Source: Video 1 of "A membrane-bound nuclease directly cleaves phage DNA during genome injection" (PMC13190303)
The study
The authors work with Escherichia coli (MG1655 derivatives) and bacteriophage λ, and ask how SNIPE, found in an earlier genetic screen, acts on phage infection.

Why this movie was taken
It is part of the first description of SNIPE, comparing three strains side by side. Left, "No defense": cells with an empty vector. Middle, "Abi system": cells with PD-λ-3, classed as an abortive infection system, as a control. Right, "SNIPE": cells with SNIPE. Growing cells were mixed with a λ strain that cannot form lysogens, at a dose meant to infect about half of them, left 8 min for adsorption, washed to remove free phage and placed on LB agarose pads at 37 °C. Imaging began 20 min after mixing. Phase contrast only, no fluorescent marker; infected cells are not labelled. One frame every 10 min, printed clock 0 to 180 min. Scale bar 3 µm.

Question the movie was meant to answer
What happens to the cells of each strain over three hours after exposure to the phage, and do the strains differ?

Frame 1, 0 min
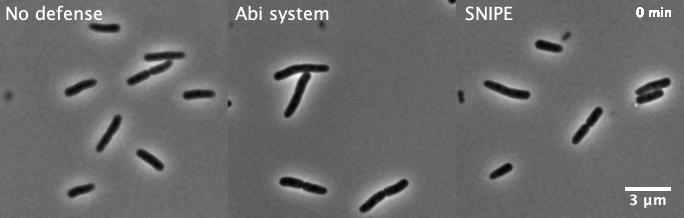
Three strains of *E. coli* are about 20 min past mixing with λ, and every full-sized rod still looks intact and phase-dark, meaning its envelope is holding in a dense cytoplasm. Several were dividing: rods in all three strains carry a mid-cell constriction, and in the SNIPE close-up the septum has nearly split one cell into two daughters.

From other work, λ binds the LamB porin and passes its DNA across the inner membrane with help from the ManYZ sugar transporter. Since this phage cannot form lysogens, a successful infection should replicate, assemble virions and then lyse the cell, as holin opens the inner membrane and endolysin cuts the wall, typically about an hour after infection. Any infected cells here are therefore probably still before lysis, looking no different from uninfected neighbours.

The comparison separates three fates: lysis with phage release, abortive infection, in which the infected cell stops growing or dies before releasing phage, and defense that spares the cell itself. Because the dose should leave about half the cells uninfected, and each field holds only about four to eight, one growing cell proves little. The informative outcome is whether nearly all lineages of a strain keep growing.

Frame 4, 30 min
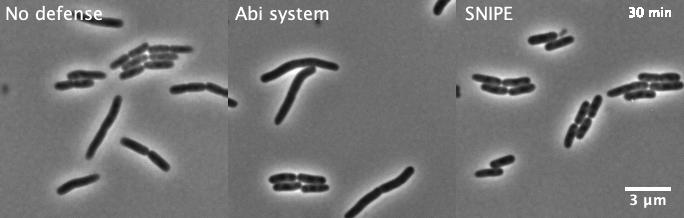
Growth has separated from division in some cells, the first likely sign of which ones are infected. In the no-defense strain, one central rod has lengthened by well over half without dividing, and two others also elongate undivided, while the remaining lineages divide. In the Abi strain only one of four fully visible lineages divides, reaching four cells; the other three elongate, including one whose mid-cell constriction at 0 min never completed. Every SNIPE lineage has divided, some twice.

λ is known to make Kil, an early protein that blocks FtsZ ring assembly, so the long cells are probably expressing phage genes while still building wall and cytoplasm. If so, the Abi system lets infection begin, whereas SNIPE probably stops it before Kil acts. SNIPE cells that were simply never infected could look the same, though all of them escaping by chance is unlikely. No cell has visibly lysed, about 50 min after mixing.

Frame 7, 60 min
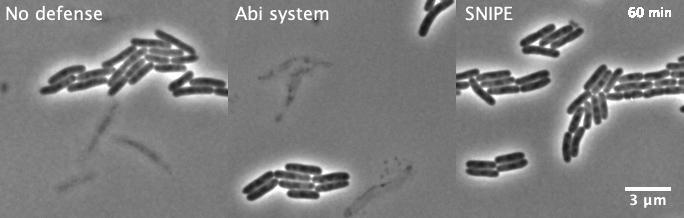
Lysis now sorts the lineages. Without defense, four of the eight founder lineages lose their phase-dark contents, as expected if about half were infected; three go between 40 and 50 min. Holin and endolysin typically leave such rod-shaped ghosts (PMC10865782), and 60–70 min after mixing fits λ. Division did not mark the uninfected: one doomed rod had already divided by 30 min and its daughters lysed together, while the long central rod divided by 40 min and its daughters lysed in successive intervals. Infection therefore delayed division in some cells rather than blocking it in all, and daughters probably inherited phage.

All three Abi filaments also lyse, the first by 40 min and the others by 60, and a fourth Abi cell at the field edge is debris by 50. The later two filaments barely lengthened between 30 and 50 min, which suggests growth arrest before death, and they leave ragged, granular remnants. Phase contrast cannot show whether they released phage. The dividing Abi lineage, probably uninfected, keeps proliferating.

Every visible SNIPE lineage keeps growing and dividing, with no ghosts through the expected lysis window, strengthening the case that SNIPE spares infected cells.

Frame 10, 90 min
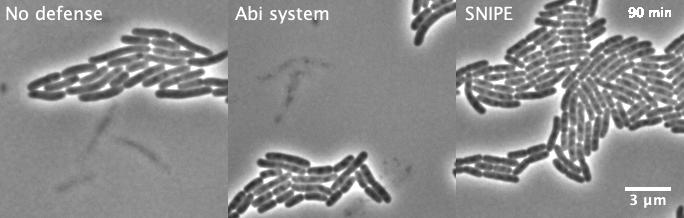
Division has slowed in the no-defense survivors while growth continues. Their rods are clearly longer at 90 min than at 60, but few new cells have appeared, especially after 70 min. These lineages were dividing normally before, so phage released by the neighbours that lysed between 40 and 60 min has probably infected them in a second round, with Kil or the burden of phage replication delaying septation. Crowding or nutrient limits are less likely, since denser SNIPE colonies on the same medium keep dividing. If this is reinfection, lysis should come roughly an hour after the release.

The surviving Abi lineage keeps dividing, from eight cells to more than twenty, even beside a lysed relative's fading remnant, which fits little or no phage release there. At the field edge, however, one Abi cell is a curved filament several times longer than its neighbours, intact and without a visible septum; it may be an infected cell that has not lysed, or one with an unrelated division fault.

SNIPE microcolonies merge and cover the most ground because all founders survived, not because they grow faster: early on, isolated SNIPE lineages doubled in area about every 26–28 min, like the surviving Abi lineage (about 25 min). No new lysis is visible in any strain. With no burst cells nearby, SNIPE lineages may not have faced a comparable second phage dose.

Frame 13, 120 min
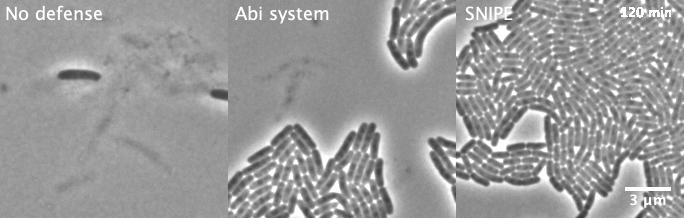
The no-defense microcolony collapses in a second wave of lysis, the outcome expected if phage from the first bursts had reinfected it. Nearly every rod is still intact at 100 min. Most have become granular debris by 110 min, and by 120 min only one whole rod and the tip of another remain. That is about 50-70 min after the first cells burst, or roughly one λ cycle, and the tight timing suggests these cells were infected almost together. The remaining rod barely lengthens after 110 min, so it is probably infected too rather than resistant.

The Abi survivors keep dividing beside old remnants, with no new lysis 60 min or more after their relatives died. Against the no-defense collapse, this strengthens the case that those deaths released few or no infectious phage.

SNIPE cells pack into a nearly continuous sheet without visible ghosts; the paler interior rods reflect crowding in phase contrast, not lost contents. With no local burst, they still have not visibly faced this second challenge.

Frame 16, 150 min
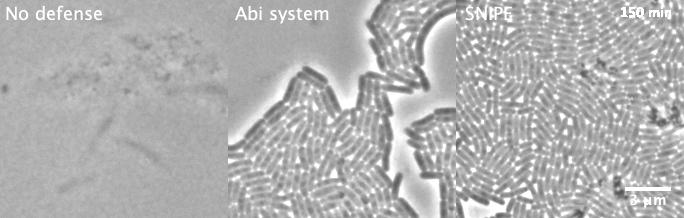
The no-defense population in this field is now extinct. By 130 min both the last whole rod and the one at the field edge have become faint remnants, and nothing regrows through 150 min. Their lysis supports the suspicion that they were infected rather than resistant; they probably lagged through later infection or cell-to-cell variation in holin timing.

The Abi survivors keep dividing. Two of their microcolonies meet around 140 min, and cells at the contact swing sideways by 150 min as growth pushes them together. The colony reaches the old remnants with no new lysis, about 90 min after those cells died, which further argues against substantial release of infectious phage.

SNIPE cells close their last gaps into a nearly continuous sheet. Dark clusters appear within it from 140 min, most likely cells forced into a second layer by growth pressure. Lysis should leave paler ghosts, although phase contrast alone cannot exclude a few dead cells there.

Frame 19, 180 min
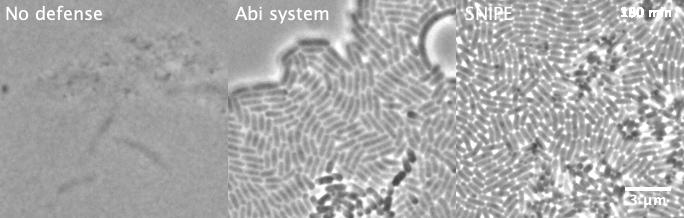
The Abi survivors now do what SNIPE cells did earlier and begin to stack, although open agarose still borders their sheet. Interior growth pressure, rather than lack of ground, probably drives this: in other E. coli microcolonies a second layer starts near the centre or where colonies collide, from mechanical force alone (PMC4208374). Most interior gaps close by 170 min. Dark, intact rods first rise out at 160 min, and by 180 more form a line near where two microcolonies met. The SNIPE clusters also enlarge without visible ghosts. Rods within both sheets look shorter, possibly because growth slows as nutrients are depleted. The curved Abi filament at the field edge is still whole and undivided, so not every long Abi cell lysed.

The no-defense remnants do not recover. The fates therefore differ: undefended cells lyse and their neighbours follow; three long Abi founders lyse, while one fully visible lineage and others entering from the edges cover most of the field; every visible SNIPE lineage survives. With half the cells infected, five or six SNIPE founders would all escape by chance in only about 3% to 1.6% of such fields. SNIPE thus probably spares infected cells, acting early, though this movie cannot show at which step.

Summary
Λ turns an unprotected *E. coli* cell into a phage factory and then bursts it, so survival depends on whether and when a defense interrupts that program. At 0 min (20 min after mixing) all three strains hold intact rods. By 30 min some no-defense and Abi cells elongate with delayed division, probably because phage genes are active, while every SNIPE lineage divides. Between 40 and 60 min four of eight no-defense lineages lyse into faint ghosts; three Abi filaments and a fourth Abi cell at the field edge lyse by 60 min. The remaining no-defense cells then grow long, divide little, and collapse, mostly between 100 and 130 min, as expected if phage from the first bursts reinfected them. Abi survivors keep dividing beside their dead relatives, so those deaths probably released few infectious phage. SNIPE lineages grow about as fast as the Abi survivor but lose no founders, and form a nearly continuous sheet by 150 min without visible ghosts. By 180 min dense SNIPE and Abi sheets have begun stacking, probably under growth pressure, as in uninfected *E. coli* microcolonies (PMC4208374).

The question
The strains differ clearly. Without defense, the visible population is destroyed in two waves (ghosts at 60 min, only debris at 150 and 180 min). With Abi, three of four fully visible founders elongate and die (by 60 min), while one dividing lineage and cells entering from the edges cover most of the field (90–180 min). With SNIPE, every visible founder lineage proliferates (30–180 min). The movie answers what happens to the populations clearly, but only partly what happens to infected cells. Infection is unlabelled, each strain has one small field, and SNIPE cells may have met less phage. Universal escape of five or six founders by chance is unlikely (about 2–3%), so SNIPE probably spares infected cells. The mechanism cannot be seen here; a review describes SNIPE as a membrane nuclease associated with ManYZ that cuts phage DNA as it is injected (PMC12904381).

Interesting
1. Abi cells elongate for tens of minutes and then lyse at roughly the time undefended cells do, yet nearby survivors thrive. Abi may act late, spoiling virion production while phage lysis proteins, or the defense itself, open the cell. One long undivided Abi filament at the field edge stays intact to 180 min, so lysis may not be the only outcome, if that cell was infected. Moderately sure of late action, unsure of the cause. Test: infect with holin or endolysin mutants and count infectious centers and released phage.

2. No-defense survivors lengthen and divide little from about 70 min, well before their near-synchronous lysis. Slowed division may report reinfection early: Kil lengthens induced λ lysogens before they lyse (PMC3961180). Some first-wave cells nevertheless divided before lysing, so the sign is imperfect. Fairly sure of the sequence, less sure of the cause. Test: use phage with a fluorescent early-gene reporter, a *kil* deletion, or a pad that inactivates free phage.

3. No SNIPE lineage shows an obvious elongation or pause, suggesting that defense costs little and acts before phage genes disturb division. Reduced adsorption could look alike but is unlikely: the screen that found a membrane-anchored DUF4041 nuclease, probably SNIPE, reported normal adsorption for all its systems (PMC9519451). The study's companion movies agree with early action. After λ*parS* infection SNIPE cells show few CFP-ParB foci and keep growing, while empty-vector and E414A cells fill with foci and many lyse; yet SNIPE does not stop lysis when a resident prophage is induced. Fairly sure of an early step, less sure that no cost exists, since some cells here were probably uninfected. Test: track labelled phage DNA alongside single-cell growth at high phage dose, comparing SNIPE cells with and without a focus.

